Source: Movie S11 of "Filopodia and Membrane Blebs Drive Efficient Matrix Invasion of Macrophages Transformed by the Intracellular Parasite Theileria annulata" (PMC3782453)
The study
The authors embed bovine macrophages infected and transformed by the intracellular parasite Theileria annulata (line TaH12810, from Holstein cattle) in three-dimensional matrices. They film the cells live to describe their shape and movement, and where actin and the membrane-cytoskeleton linker ezrin are found.

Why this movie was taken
It is the transmitted-light view (called phase-contrast in the caption, grey scale in the text) of a cell in Matrigel. The same cell was also filmed for Lifeact-mCherry (F-actin, Movie S12) and ezrin-YFP (Movie S13), so this view gives the cell outline for those two. No fluorescence is shown here, and no drug treatment is stated. Single panel. The stated interval is 60 s; the printed clock runs from 0 to 266 min. The file has fewer distinct frames than this interval would give, so some frames may be repeats. Scale bar 10 µm.

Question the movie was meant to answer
How do the shape, surface and position of the infected cell change over time in Matrigel, if at all?

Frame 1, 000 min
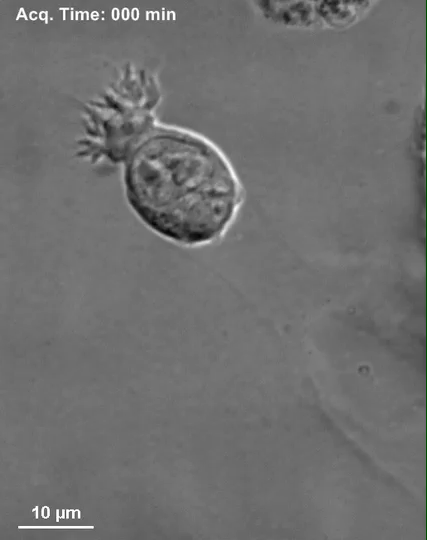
This is a bovine macrophage carrying *Theileria annulata*, whose multinucleate schizont lies free in the host cytoplasm and keeps the leukocyte proliferating and, in other work, makes it more motile and invasive (PMC3953445). The cell is embedded in Matrigel, a laminin- and collagen IV-rich gel resembling basement membrane. To move through it, a cell must push out its front by actin polymerisation or by pressure-driven blebbing, then bring its bulky nucleus along by cortical contraction, squeezing through the matrix or loosening it. Ezrin, when active, ties the plasma membrane to cortical F-actin. In many cells this stiffens the surface, but mouse macrophages lacking all ezrin-family proteins still invade Matrigel with a normal cortex (PMC11535515), so its importance here is open. Neither protein is visible; the movie tests how shape, surface and position change.

The cell is already strongly polarised. One pole extends a lobe about 10 µm long, joined at a narrower neck and bristling with tapered, finger-like projections a few micrometres long, probably actin-supported because blebs would be rounder. The remaining body, roughly 18 µm long, is smooth and rounded, suggesting a cortex under tension. The large rounded compartment just behind the neck is very likely the nucleus, since ezrin-YFP is excluded from that half of the body in the companion film of this cell; the schizont cannot be identified with confidence. A small nub opposite the lobe may be the rear, but one frame cannot show migration.

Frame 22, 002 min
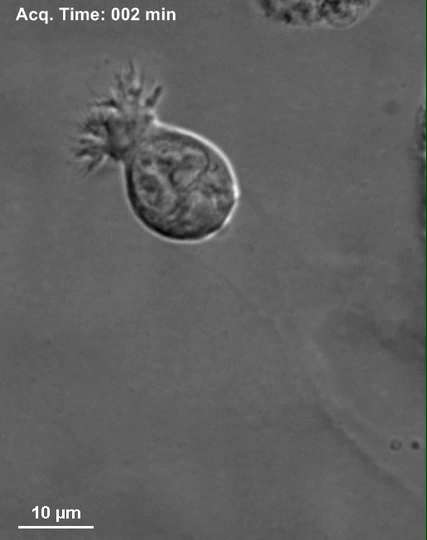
The macrophage is remodelling its surface without moving. Its body and neck stay in place over two minutes, while the finger-like projections on the lobe change length, angle and grouping, so they are dynamic, as expected if actin keeps assembling and disassembling in them. They may be probing or gripping the Matrigel, but they have not yet pulled the body forward.

The smooth body is active too. At about 1 min a shallow, smooth-edged bulge lifted beside the neck, with a second contour beneath it, and by 2 min it had gone. This is probably a small bleb: internal pressure pushes membrane away from the cortex, then a new actomyosin cortex pulls it back. That fits the tense cortex suggested earlier. The nub at the opposite pole also fluctuated and has now largely flattened, so it was probably a transient protrusion rather than a fixed rear. Inside, organelles shift and the rounded compartments look sharper, though a small focus change could contribute.

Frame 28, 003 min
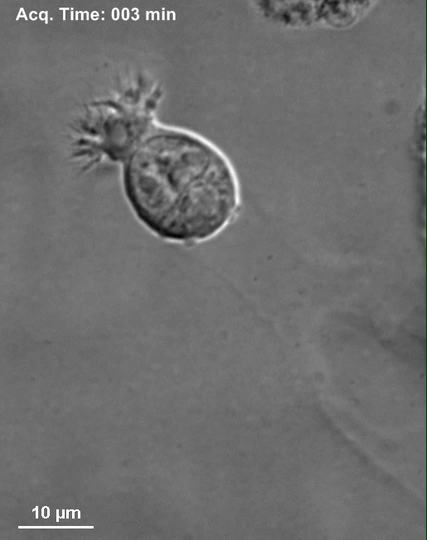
The macrophage is blebbing at the pole opposite its spiky lobe while staying in place. A smooth, rounded bulge about 3 µm wide rises from a body surface that had just been even, and is gone again in less than about 40 s, leaving two smaller bumps, one near its site and one farther round toward the side. Such rapid turnover supports pressure-driven blebs, with membrane lifting off the cortex for a moment and probably being drawn back by new actomyosin. Blebs keep appearing at this pole, but not because ezrin is scarce there: in the companion ezrin-YFP film of this cell, the rear cortex carries about 1.4 times the signal of the flanks, while Lifeact shows only a thin F-actin layer around the whole body. Higher contraction or pressure at the rear, or ezrin that is present but inactive, could explain the blebs; the signal does not report activity.

The lobe keeps its tapered projections, which only rearrange, so the two poles are using different kinds of protrusion. The nucleus, with dark spots that may be nucleoli, still lies behind the neck, with granular cytoplasm on its far side. The rear contraction has therefore not pushed it into the lobe. A pale rounded area in the lobe may be a vacuole or a focus change.

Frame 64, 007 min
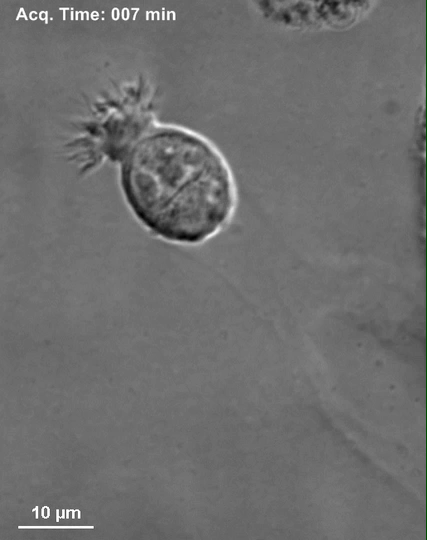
The macrophage keeps blebbing at its rear pole but still gains no ground. Over four minutes small bulges rise and subside at several places around that end: on the flank, then on the opposite side, then near the tip, each lasting about a minute or less. Because the site keeps moving, the cortex there is probably failing and being repaired locally, rather than having one fixed weak point. The flanks toward the neck stay smooth.

The lobe keeps its crown of tapered projections, which still rearrange. Its pale round area has gone, so it was transient or a focus effect.

Inside, the boundary between the probable nucleus and the granular cytoplasm has changed from wavy to nearly straight. The nuclear envelope may be flattening under pressure from behind, although a focus shift could contribute. The nucleus has not entered the neck. Faint lines in the Matrigel lead away from the rear pole; they could be a track from earlier passage or merely a crease in the gel.

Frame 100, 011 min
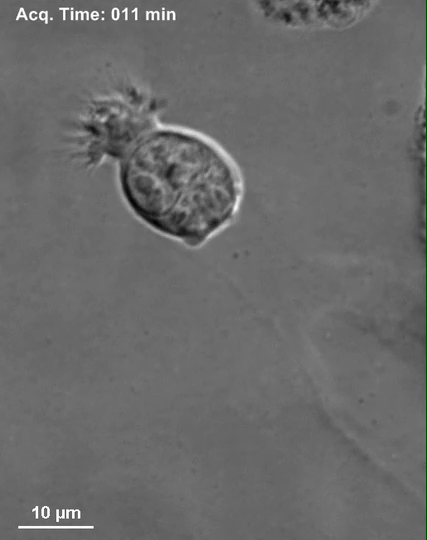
The macrophage keeps cycling small protrusions around its rear without advancing; neck and body hold their place in the Matrigel. At about 8 min a broad, pale bulge lifts on the flank and subsides within about a minute, then a double-humped one forms at the rear tip. The flank swells again at 9 min, and at about 10 min a clear, round bleb about 2 µm wide stands on the rear beside another faint, broad bulge, both gone 20 s later. At 11 min the tip carries a small tapered nub. Blebs recur somewhat more often near the tip, but they spread over a broad rear zone, so membrane release and repair probably follow contraction of the whole rear cortex rather than one weak point. The pointed nub could instead be membrane still held by the gel, since it faces the faint line in the matrix.

The lobe's projections keep rearranging, and some now look shorter, so actin turnover there is still not producing net traction.

The straight internal boundary has become curved again and rounded compartments stand out behind it. Sustained nuclear flattening is therefore less likely than organelle movement or a focus shift.

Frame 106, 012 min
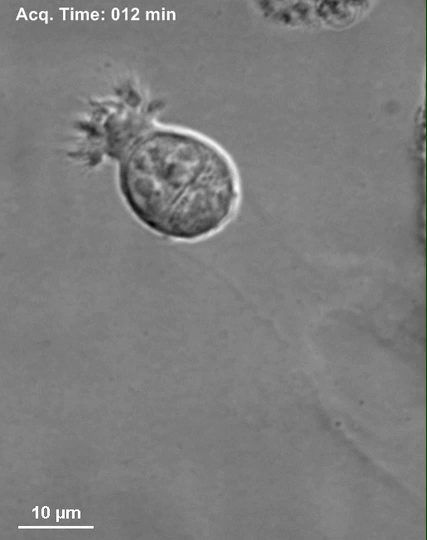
The macrophage has drawn in its rear nub and rounded up behind, again without moving through the gel. The nub first shrinks to a faint fringe outside the cell edge, which then disappears, leaving a smooth, evenly curved rear by 12 min. This stepwise loss within about a minute fits a bleb whose membrane is pulled back onto a rebuilt contractile cortex. It weakens my idea of membrane held by the gel, since no strand is left stretched toward the matrix line.

The lobe keeps its tapered projections and the neck its place, so rear retraction has not driven material forward visibly.

Inside, the boundary behind the probable nucleus has straightened into two close parallel lines. Because it straightens and curves repeatedly, it is probably a deformable interface, perhaps the nuclear envelope pressed against a neighbouring compartment, or a fold in the nucleus. Specks and lines in the gel also change sharpness, so a focus shift may contribute.

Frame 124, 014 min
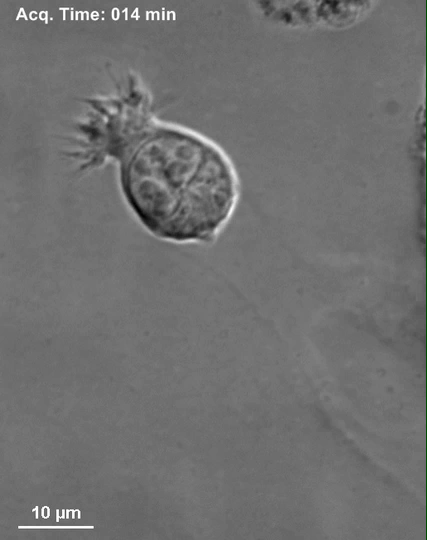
The macrophage has resumed blebbing at its rear, so the smooth, rounded state was only a brief pause. A faint, low bulge lifts on one rear flank soon after 12 min and shrinks to a small nub there, which fluctuates through 13 min. By 14 min another small protrusion stands on the opposite side of the rear, beside a locally angular edge. Membrane release and cortical repair therefore still occur across a broad rear zone, probably under continuing actomyosin tension.

The lobe's projections have spread into finer, longer spikes, some about 3–4 µm long. Such slender shapes fit filopodium-like actin bundles, perhaps probing the Matrigel, but neck and body stay put, so they produce no net advance.

Inside, the straight double line has become a bent, branching boundary between rounded compartments with dark centres. This could be a folded nucleus with nucleoli or vesicles pressed together; a focus shift may contribute, and the schizont remains unidentifiable.

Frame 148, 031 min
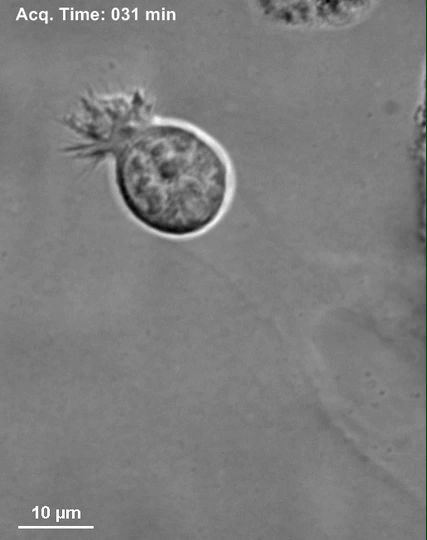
The macrophage first keeps blebbing, then rounds up. Up to about 16 min small bulges still come and go at the rear tip and flank, including a rounded flank bleb about 2 µm wide. One small bulge remains at the tip at 21 min and one on the flank at 26 min; by 31 min the whole body is smooth and nearly spherical, about 15 µm across. The rear has drawn in by roughly 1 µm, probably as actomyosin tension evens out around the cortex. Views are only every 5 min after 16 min, so brief blebs could have been missed.

The lobe has also shortened and become more compact. Its crown is lower, while a bundle of long, straight spikes persists beside the neck, perhaps actin-supported contacts with the gel. The body lies only slightly closer to the lobe, so this is rounding rather than migration.

The internal boundary is no longer distinct and a dark spot stands near the centre, but the contents have not mixed: in the companion film, ezrin-YFP is still excluded from the half near the neck, with a blurrier edge. The nucleus is therefore intact and has probably tilted or lies at another focus. Rounding could still prepare for mitosis, but the cell has not yet broken down its nuclear envelope.

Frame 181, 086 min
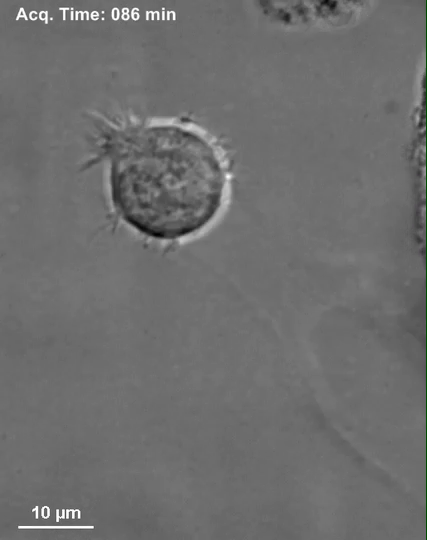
The macrophage is losing its polarity: it absorbs much of the lobe and grows fine spikes over its formerly smooth body. A small point appears at the rear by 56 min, several spikes line the rear flank by 66 min, and by 86 min spikes 1–3 µm long ring much of the cell. They are tapered and include no obvious round blebs; in the companion films of this cell they contain both F-actin and ezrin, so they are actin-supported microspikes rather than pressure-driven protrusions. The lobe has shrunk to a short tuft, yet the body has shifted only about 1 µm.

The internal boundary stands out again between 46 and 66 min. Beside it, striations fan out from one area, perhaps organelles aligned on microtubules near the centrosome. By 71 min the boundary and fan have given way to evenly granular contents. Over the same period ezrin-YFP in the companion film, until 66 min sharply excluded from the nuclear half, begins to even out at 71 min and is uniform by 86 min. The nuclear envelope has therefore very likely broken down as the rounded cell enters mitosis, although no chromosomes or spindle are identifiable here.

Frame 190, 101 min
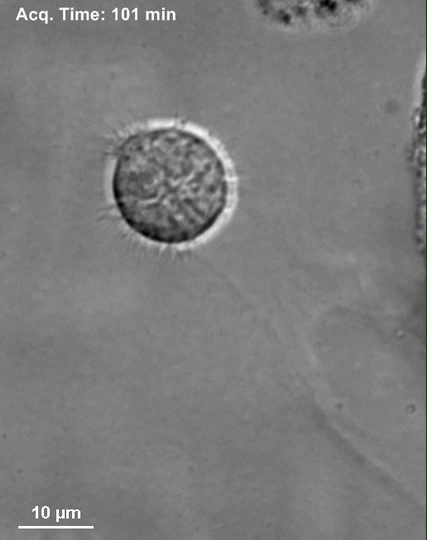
The macrophage has finished absorbing its lobe and lost its front–rear polarity, becoming a nearly even sphere about 15 µm across. Most of the lobe goes between 86 and 91 min, leaving a low tuft that shrinks to short spikes by 101 min. The cell centre shifts by less than 1 µm, away from the former lobe, so the body takes the lobe back instead of following it into the gel.

Fine spikes now surround the cell, mostly 1–2 µm long and more uniform than before, and no blebs are seen. An evenly tensed cortex would explain this, and in the companion films F-actin and ezrin now both ring the whole cell instead of marking opposite poles. In other cell types, ezrin-family proteins stiffen the cortex at mitotic entry, although mouse macrophages keep normal cortical stiffness between divisions without them (PMC11535515).

The contents stay granular until 96 min, then by 101 min show streaks diverging from near the centre. Spindle fibres or aligned organelles could produce these. The sharp nuclear boundary has not returned here, nor the sharply excluded half in ezrin-YFP, so mitosis is well supported. However, no chromosome plate is identifiable, and focus or rotation may affect the streaks.

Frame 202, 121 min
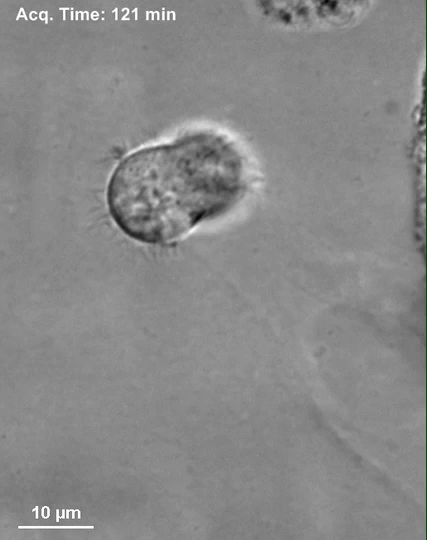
The macrophage has abruptly changed from a sphere to two joined lobes, most likely as it begins cytokinesis. It stays round and finely spiked until 116 min, then within 5 min stretches to about 18 µm and indents on opposite sides, sharply on one and shallowly on the other. A contractile actomyosin ring pinching between separating chromosome sets would explain this speed and geometry. The lobes are similar in size, and their axis runs across the old lobe–rear axis, so this is not the earlier lobe regrowing. One lobe is blurred, so it probably lies at another depth.

The interior supports division: by 106 min two rounded structures sit on opposite sides of the cell with streaks between them, perhaps spindle-related, though no chromosomes are identifiable. In other work, the schizont binds the host spindle and is shared between daughters; that cannot be seen here.

A large bleb or squeezing into the gel could look similar, and separation is not complete. Spikes persist around the sharper lobe, suggesting local membrane–cortex attachment survives the shape change.

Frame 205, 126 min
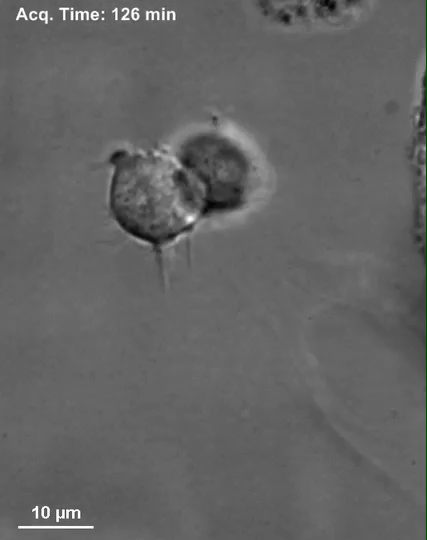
The macrophage has divided into two rounded daughters within 5 min, confirming cytokinesis as the best reading of the earlier indentation and making a large bleb unlikely. The furrow has deepened into a sharp boundary between bodies about 12 and 10 µm across, close to the 12 µm expected if a 15 µm sphere splits equally. The daughters still touch and partly overlap in depth, so any remaining midbody bridge would be hidden. A dark oblong body beside the boundary in the sharper daughter is most likely this overlap rather than condensed chromatin, because ezrin-YFP in the companion film is brightest exactly there, as two stacked cortices would make it.

The cortex is changing as well. The even fringe of microspikes has largely gone from the sharper daughter, replaced by a crinkled edge, a blunt knob at the former tuft and two slender processes about 4–6 µm long. The longer one contains F-actin in the companion Lifeact film, and the cell edge beneath has barely retreated, so it probably grew out by actin assembly rather than being left behind as a retraction fibre. The processes may be renewing contact with the Matrigel. Sharing of the schizont cannot be seen.

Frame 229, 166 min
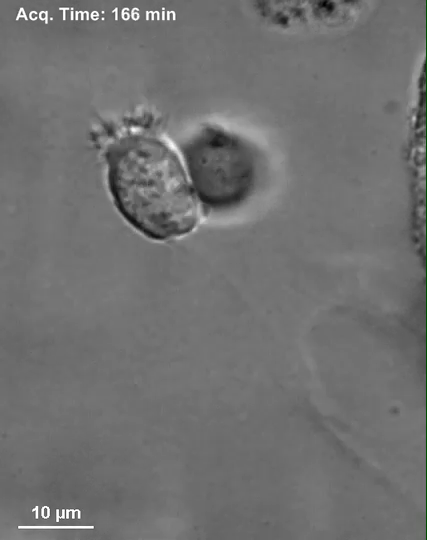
The better-focused daughter has rebuilt a front–rear polarity within about 40 min of division. Its long processes are transient: a pair about 6 µm long still leaves the furrow side at 131 min and has gone by 136 min. Fine spikes cover its free surface through 151 min and bunch into tufts by 156 min. At 161 min the far pole carries a dark, rounded bulge, probably a bleb; by 166 min flanks and far pole are largely smooth, and a dense crown about 9 µm wide caps one end of a body now roughly 15 by 10 µm. The two cytoskeletal markers have separated again: in the companion films F-actin gathers in the crown, about three times brighter than the rear cortex, whereas ezrin is strongest along the smooth rear. Actin assembly therefore probably builds the crown, while ezrin marks the opposite cortex, as ezrin-family proteins do at the rear of polarised T cells (PMC3619129). The crown faces the way the mother's lobe did, perhaps because the knob there at 126 min marked a persisting cortical site or gel contact.

The sister stays round, with dark tufts at its edge, but lies out of focus. It first dents its neighbour, then their contact flattens; neither migrates away, and a short dark spot at the contact at 136–141 min leaves a midbody possible. From about 161 min ezrin-YFP is again excluded from the crown side of the sharper daughter, so its nucleus has probably re-formed there; the schizont remains unidentifiable.

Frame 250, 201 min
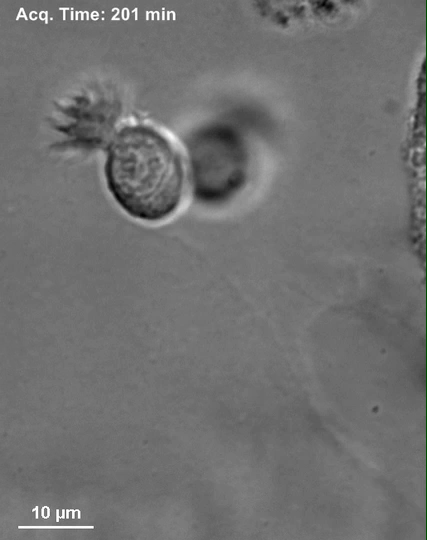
The better-focused daughter has rebuilt the mother's architecture: a spiky lobe, a narrow neck and a smooth, rounded body. Its rear first puts out small, rounded bulges at 171 min, probably blebs, then loses them and becomes smooth by 186 min. Meanwhile the crown gathers to one side, and from 181 min it grows into a lobe about 10 µm long. The body shortens to about 13 µm, so rear contraction may push cytoplasm forward while actin assembly supports the lobe's tapered spikes.

The rear edge and body centre advance about 2 µm toward the lobe, the clearest forward shift so far, although rounding explains part of it and the body has not passed the neck.

The sister extends a blurred projection on its far side from about 181 min, probably its own lobe, so both daughters may be repolarising on diverging axes while their bodies still abut. A curved internal boundary returns by 186 min. It is probably the edge of the re-formed nucleus, since ezrin-YFP in the companion film remains excluded from the neck side of the body.

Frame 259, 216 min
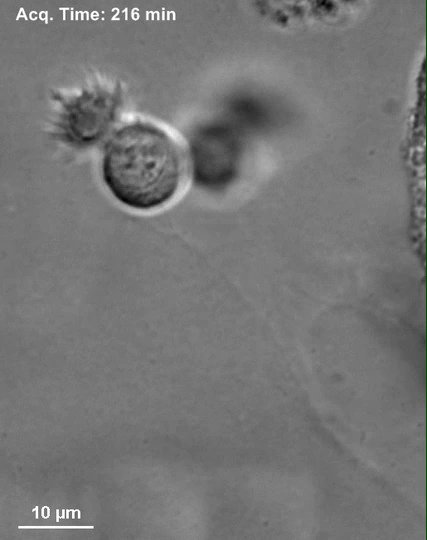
Both daughters are now consolidating a lobe-and-body shape. In the better-focused daughter, the body rounds from about 13 to 12 µm long as its rear draws in by 1–1.5 µm. The lobe compacts into a rounded knob beyond a sharp neck, and its spikes, which mostly pointed one way, radiate around it by 211–216 min. Small projections on the body's shoulder disappear. The cell is confining its actin-rich spikes to the lobe while cortical tension probably smooths the body: in the companion films F-actin is about 2.5 times brighter in the lobe than in the rear cortex, whereas ezrin is the reverse, strongest around the smooth body. Ezrin is thus present in the lobe but does not mark it out. The body centre moves only about 1 µm, so the neck has not been passed.

The sister's blurred projection becomes a distinct second mass as its body shortens by about 2 µm, strengthening the lobe reading and suggesting that cytoplasm is shifting forward, although defocus limits this. The daughters still abut.

A dark, rounded spot at 206–211 min may be a nucleolus in the re-formed nucleus, but a parasite structure or vesicle is possible.

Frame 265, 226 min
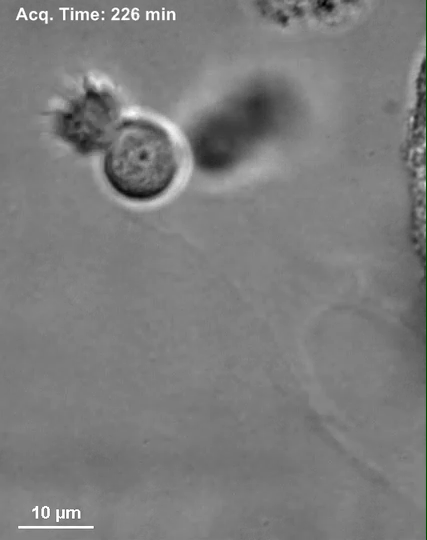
Both daughters are shifting material toward their lobes, most clearly the out-of-focus sister. Until 221 min a notch separates its body from its lobe; by 226 min the two form one elongated mass while its rear draws in by about 2 µm. Rear actomyosin contraction has probably pushed cytoplasm, perhaps with the nucleus, forward and widened the neck. Defocus leaves rotation or reabsorption of the lobe possible, although the far end has not visibly retreated.

The sharper daughter's body shrinks slightly, from about 11.5 to 10.5 µm long, and its rear advances about 1 µm. Its lobe becomes denser and sits closer to the body across a broader junction, while its radiating spikes become shorter and more clumped, probably through actin-bundle remodelling. The smooth body still has not entered the lobe.

Its dark internal spot appears as a ring at 221 min, then as a single central spot within a pale surround. A nucleolus in a rounded nucleus remains plausible, but the change could reflect focus.

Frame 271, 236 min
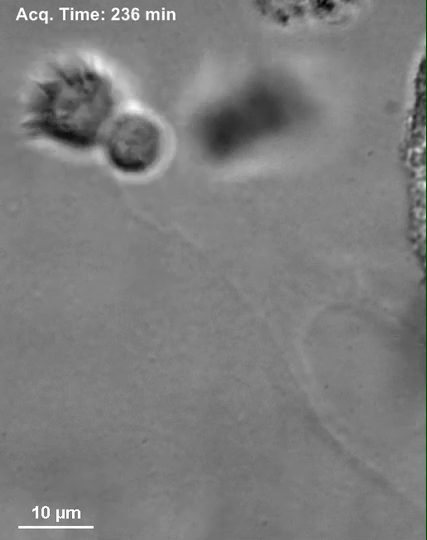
The sharper daughter is now pumping its body through the narrow neck into its lobe, the clearest migration step so far. The neck stays nearly fixed in the gel while the smooth body shrinks from about 10 to 9 and then 7 µm across, and the lobe swells to about 11 µm. If the body is roughly spherical, well over half its volume has gone forward. Rear actomyosin contraction probably drives this flow, while spikes on the lobe, now coarser and bunched at its leading side, may grip the Matrigel. The lobe's front advances about 3 µm and the rear follows by a similar distance, so this is more than rounding.

The nucleolus-like spot is gone by 231 min, replaced by a curved line. The nucleus may be deforming or moving toward the neck, but focus could explain this.

The sister's rear also draws away, opening a gap of several micrometres between the daughters. Contact appears lost, although a thin bridge outside the focal plane remains possible.

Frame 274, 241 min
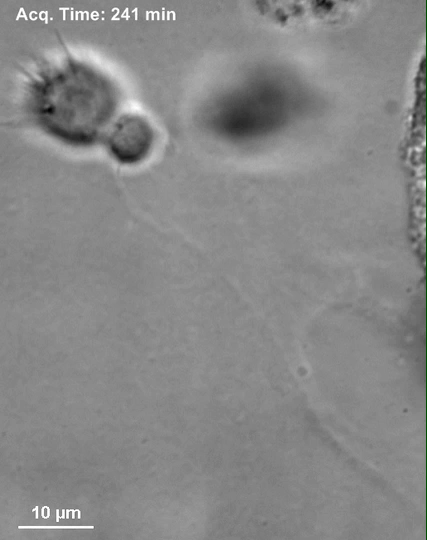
The sharper daughter keeps emptying its body through the neck into the lobe. In 5 min the smooth rear shrinks from about 7 to 5.5 µm across, roughly halving its volume if spherical, and its back edge advances about 1 µm while the neck holds its place. The lobe becomes rounder and smoother-edged, as expected if incoming cytoplasm inflates it. A mottled round area inside could be the nucleus, now forward of the neck, but focus has changed too.

The bunched spikes on the lobe give way to finer ones, including two thin processes at least 4–5 µm long, probably filopodium-like actin bundles probing or gripping the gel ahead.

A short strand now links the rear to the faint matrix line, and a faint fringe lies behind the rear on the sister's side. These may be retraction fibres or vacated gel walls, so my earlier doubt about rear attachment applies only to that moment.

The defocused sister compacts from two masses into one as its near end withdraws, consistent with its own body moving into its lobe.

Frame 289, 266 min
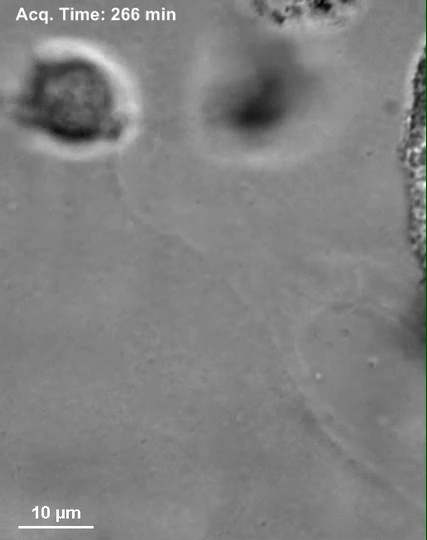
The sharper daughter has nearly finished moving through its neck. Its smooth rear shrinks steadily from about 5.5 to 2.5 µm across, its back edge advancing about 4–5 µm in 25 min, probably through continued actomyosin contraction. In the companion film ezrin stays most concentrated in this shrinking rear, as it was in the smooth cortex of the earlier body, so the retreating pole keeps its identity to the end. The neck holds its place until the last few minutes, when the remaining nub draws in against the main body. The front creeps ahead by only 1–2 µm, mostly by 251 min, so the cell is chiefly gathering up its rear. The mother reabsorbed her lobe; this daughter instead moves its body into the lobe.

At 246 min a small rounded body about 1 µm wide sits just behind the rear, gone by 251 min; it may be a bleb or a membrane remnant. Short strands toward the matrix line persist as the rear withdraws, favouring retraction fibres, but fade by 266 min. The long processes disappear and the remaining spikes cluster ahead, though blurred. By 266 min ezrin-YFP is excluded from a rounded area in the main mass, so the nucleus has probably passed the neck, although defocus limits this.

The defocused sister extends a new blurred projection away from its dense body, possibly another lobe.

